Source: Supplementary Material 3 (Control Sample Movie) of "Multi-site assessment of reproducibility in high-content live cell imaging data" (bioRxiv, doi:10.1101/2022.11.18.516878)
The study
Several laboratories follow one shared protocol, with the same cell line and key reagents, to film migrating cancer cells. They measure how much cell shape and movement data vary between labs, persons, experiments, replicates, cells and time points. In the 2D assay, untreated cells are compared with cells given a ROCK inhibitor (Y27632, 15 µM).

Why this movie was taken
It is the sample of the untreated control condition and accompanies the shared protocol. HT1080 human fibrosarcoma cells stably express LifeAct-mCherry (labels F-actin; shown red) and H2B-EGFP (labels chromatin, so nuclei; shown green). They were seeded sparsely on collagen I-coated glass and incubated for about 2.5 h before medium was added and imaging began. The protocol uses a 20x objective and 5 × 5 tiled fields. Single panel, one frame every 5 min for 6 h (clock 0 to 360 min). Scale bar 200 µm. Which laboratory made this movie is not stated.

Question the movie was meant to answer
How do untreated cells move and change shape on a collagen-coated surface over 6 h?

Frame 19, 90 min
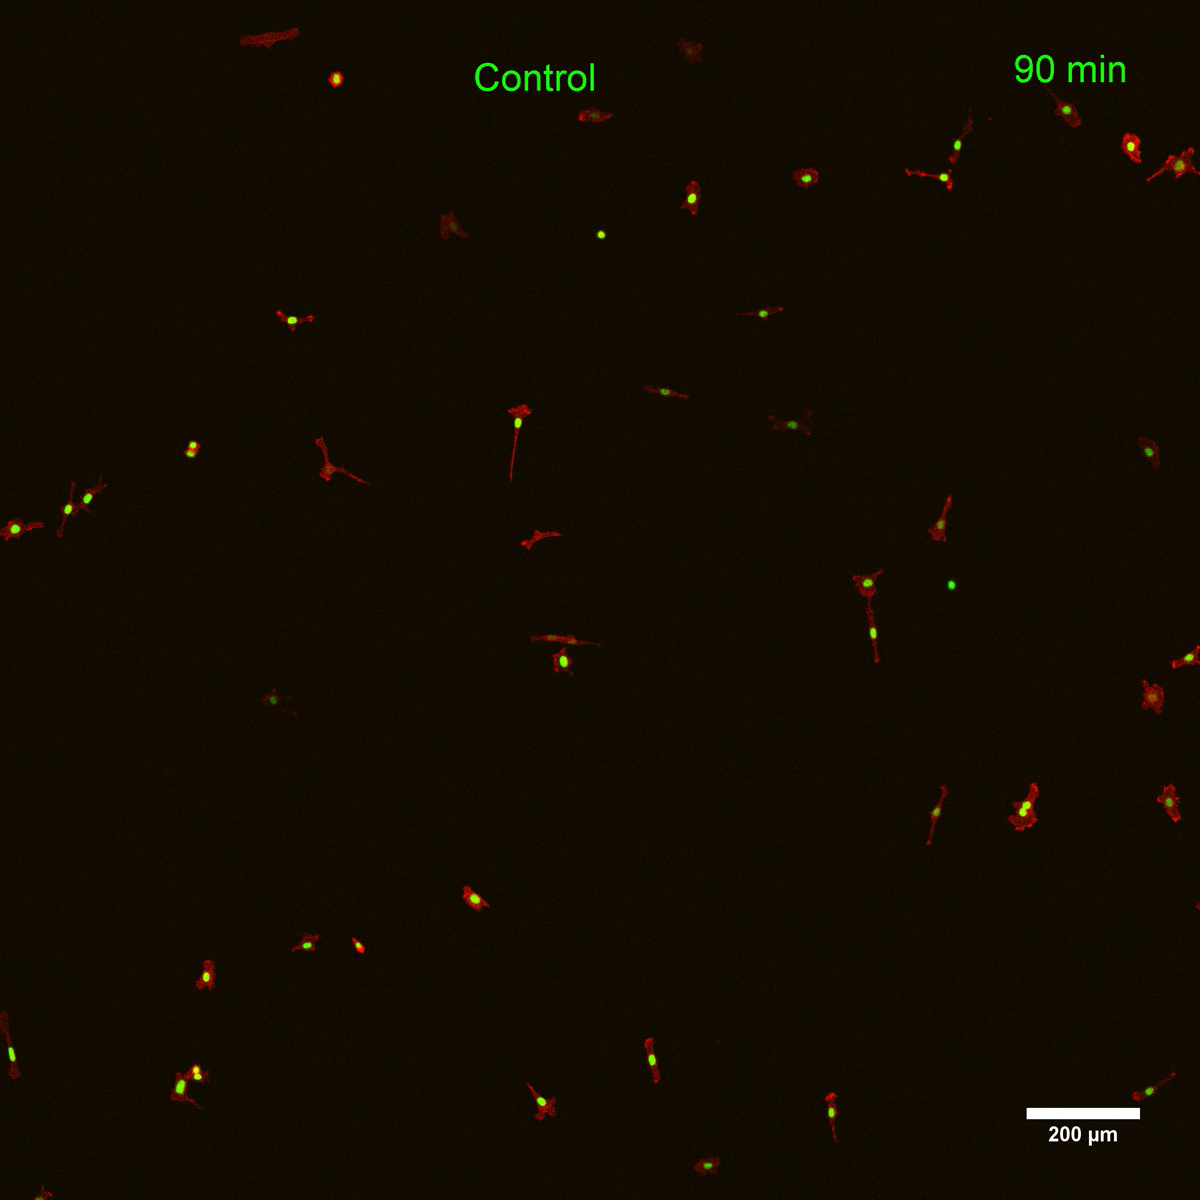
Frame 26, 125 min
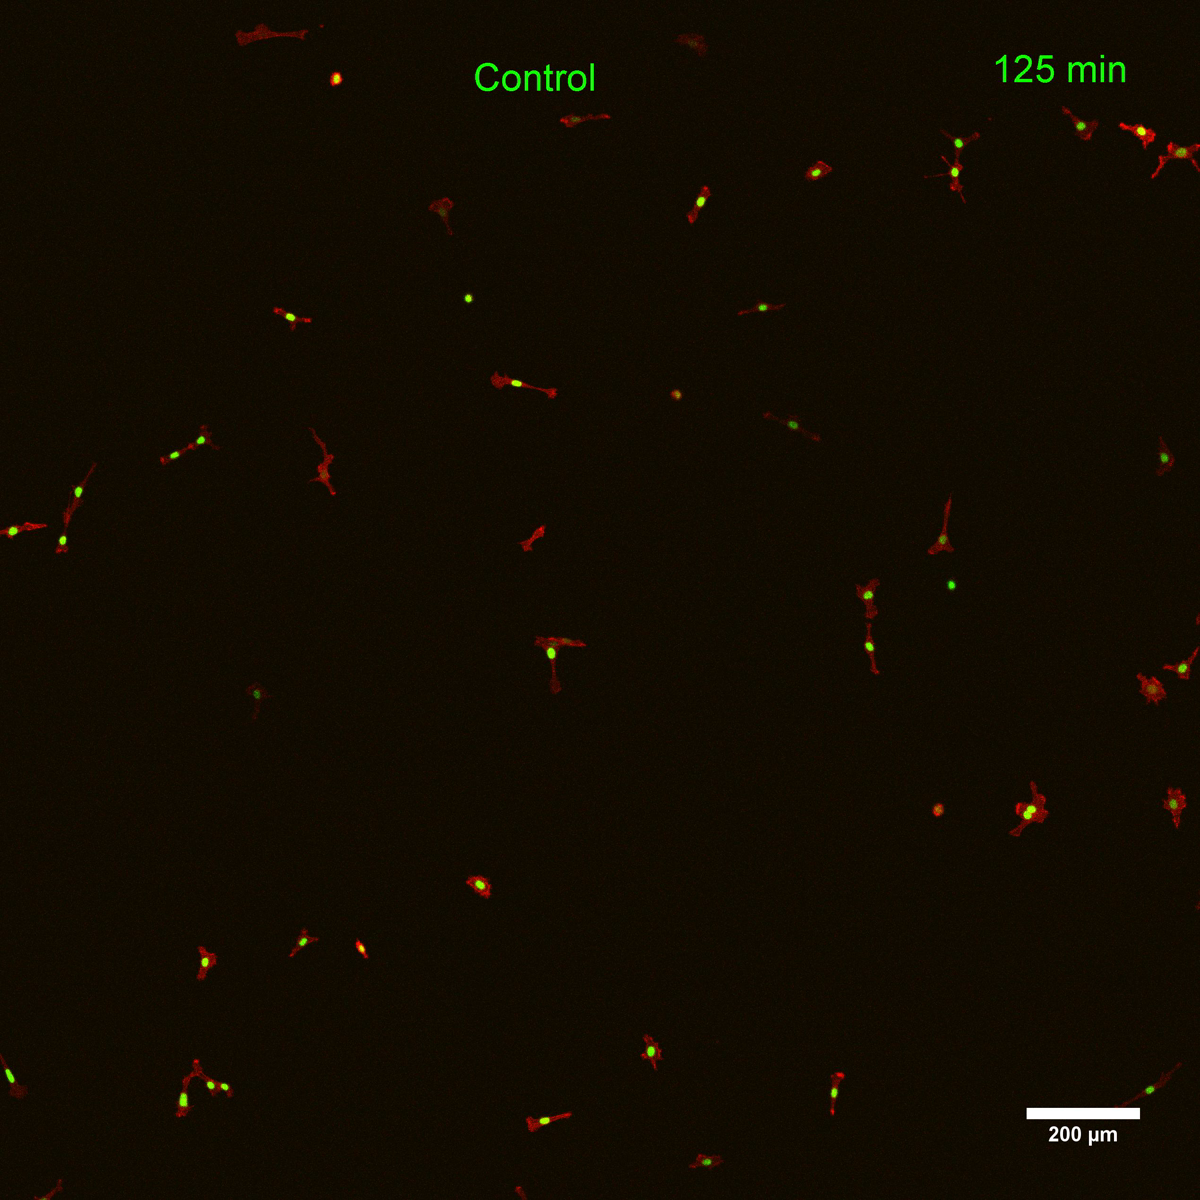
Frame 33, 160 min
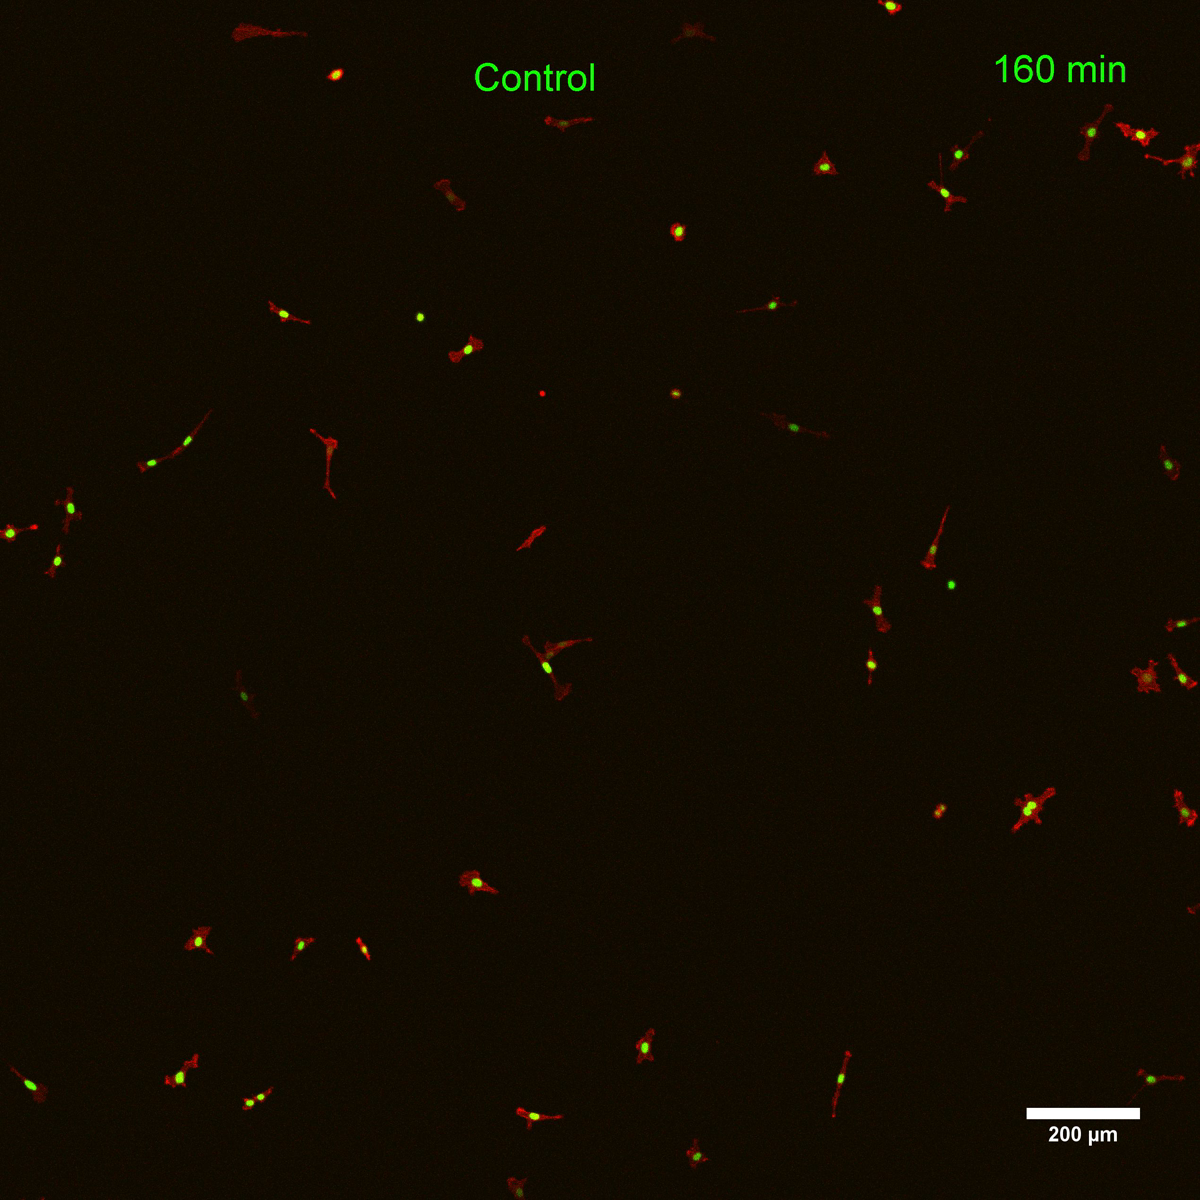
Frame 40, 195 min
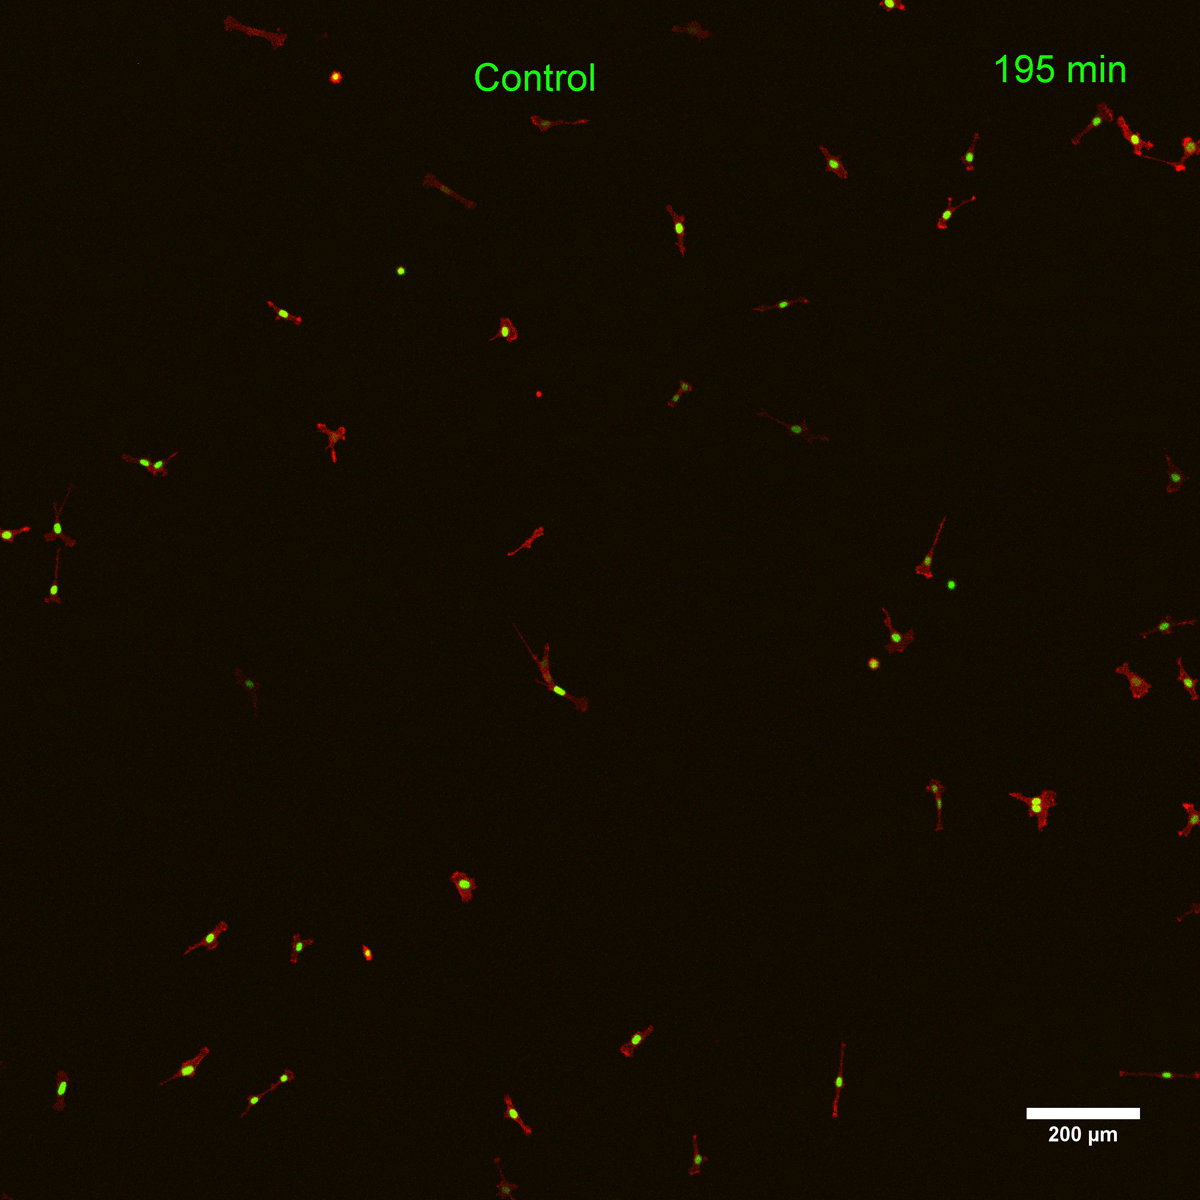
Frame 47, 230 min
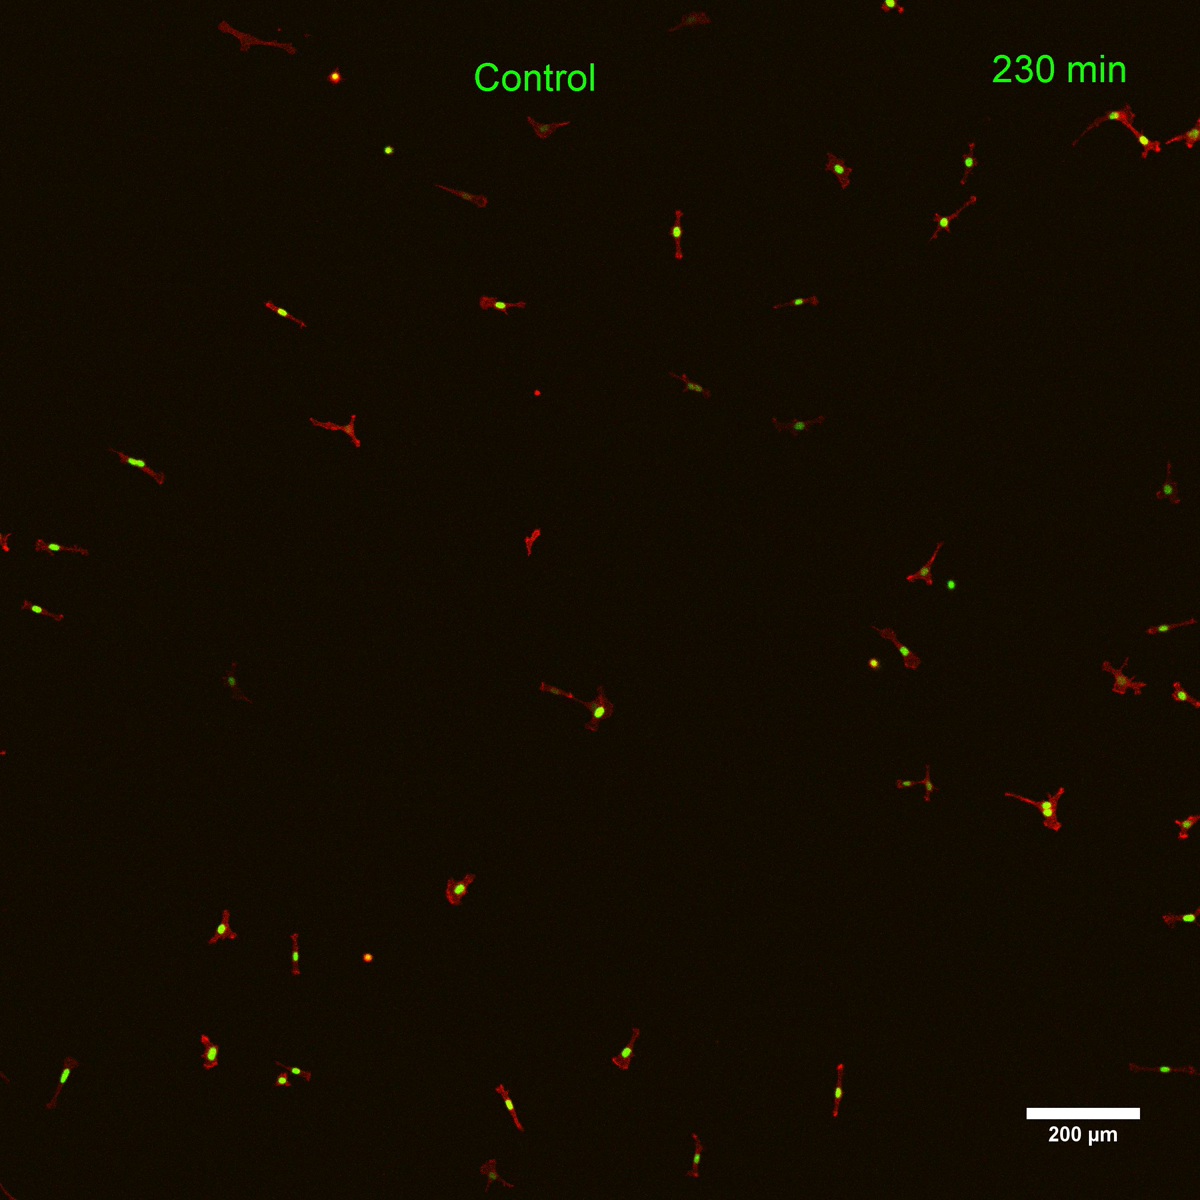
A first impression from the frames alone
A third cell docks onto a sister pair, and one sister then leaves with the outsider. From about 100 to 140 min the bright cell sits close to the middle of the elongated dim sister doublet, making a T. As it crawls away, the doublet swings from perpendicular into line behind it. After 230 min one dim nucleus lies against the bright one while the other is left in a separate spindle. The later trio ends similarly: the neighbour's nucleus and one daughter's nucleus travel off together and the other daughter stays behind. Two cases cannot establish a rule, but the pattern suggests that a crawling neighbour can pull sisters apart or take one along. Docking near the expected bridge site could involve adhesion to a bridge or midbody remnant, which is speculative. Chance contact in three-cell groups is the main alternative.

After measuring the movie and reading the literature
Crawling cell leaves with one new sister cell
In two of the three groups found in one film where a neighbouring cancer cell touched a newly born sister pair, the neighbour moved off with one sister and left the other behind, but sister cells also part with no third cell near, so a causal role for the neighbour is not shown.

What is missing comes first. Three trios in one film cannot show that an outsider causes sisters to part: all three pairs with an outsider parted, and so did two of three tracked pairs without one. The contact-site test against randomised tracks, and any membrane or midbody marker, could not be run.

What is seen is that in 2 of 3 trios the outsider left with one sister. In the first, a dimly labelled mother finishes dividing as the film opens, and its daughters stretch into a doublet. A neighbour with a very bright nucleus touches the doublet at 95 min, between its middle and the right-hand sister; the sisters are too close together to say which. The T shape is there. The sister nuclei then slide past each other and swap sides, and by about 170 min the three nuclei lie in a row. Between 225 and 260 min the link to the far sister thins to background and that sister shifts back about 20 um. The departing object's intensity equals outsider plus one sister.

In the second trio the neighbour had touched the mother before mitosis and meets the end of the pair, not its middle. After the nuclei mix, the one left behind has a daughter's size and intensity, and the neighbour's larger nucleus is in the departing pair. Against this, my tracker linked them the other way, and the departing pair has less red and green than neighbour plus daughter should have. I think the departure is real but keep those discrepancies.

In the third trio the neighbour lay against the pair from birth, left alone, and the sisters stayed together for a time. A pair far from other cells separated to 69 um, rejoined to 20 um and separated to 131 um with the same kind of strand. The ROCK-inhibitor film gave no comparable trio in the sampled distances.

I favour chance contact with ordinary adhesion and pulling. Tension in the first trio is inferred. A midbody docking site has no specific support. Fusion cannot be excluded, because all cells carry the same labels.

The searched text, Figs 1-3 and the supplement text do not report divisions or contacts, and the pipeline removes merged tracks. The nearest precedent I opened is the midwife cell in Dictyostelium; bridge rupture by the daughters' own traction is known in human fibroblasts. A fair test needs the raw control films, a membrane marker and two-colour mixed cultures.

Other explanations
1. The outsider causally pulls sisters apart or takes one along (about 15%). For: 2 of 3 trios; strand thinning and backward shift in trio 1. Against: 2 of 3 sister pairs without an outsider parted too; trio 3.
2. Docking at a bridge or midbody remnant (about 3%). For: trio 1 contact near the middle third. Against: unresolved position, 95 min after division, end-on contact in trio 2, swapped nuclei in trio 1; no marker.
3. Fusion of outsider and sister (about 7%). For: nuclei stay adjacent over 2 h in trio 1 and overlapping in trio 2. Against: tight contact looks the same here; intensities add under either reading; no clear green gain in the dim nucleus, 5x5 mean about 48 before and 34-51 later, a weak test.
4. Swapped identity in trio 2, i.e. the sisters left together. Tracker and total red point that way, but nuclear size and green sum argue against it; about 7% for that trio.

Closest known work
Nearest opened: PMC6562445, Dictyostelium 'midwife' cells (cytokinesis D): a passing cell attaches by chance, is guided to the furrow, crosses it and helps daughters separate, in 1.8-4.1% of divisions, rising with density. Same: a third cell contacts a dividing pair and the daughters part. Differs: amoeba, during furrowing. Left as new: in human HT1080 cells, contact after division and one daughter going along with the outsider, 2 of 3 trios, cause untested.
PMC5823655 (opened, passages): in human fibroblasts, traction from the daughters' own migration ruptures the bridge. Same: strand broken by crawling. Differs: no third cell; re-adhering cells that lost the midbody.
Not opened, abstracts only: PMC9730121 bridge tension review; PMC7994562 midbody remnants taken up by non-sisters; PMC5702049 30% of intestinal-organoid sisters separate.
No paper on a mammalian outsider taking one sister appeared in seven searches.

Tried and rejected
Drift or splicing. A fixed mid-bridge docking site: not resolvable, and nuclei swap. H2B gain as a fusion test: uninformative. Cell-level intensity balance: clear for trio 1, too low for neighbour plus daughter in trio 2; nuclear size then settled trio 2 better. 'The sister touched first is taken' fits both departures, but rests on following like-sized sister nuclei through overlap in n = 2, so it is not claimed. First crops were too low and were redone. The division list is from a simple tracker and is incomplete: the pairs already present at the start and trio 1 were not on it.

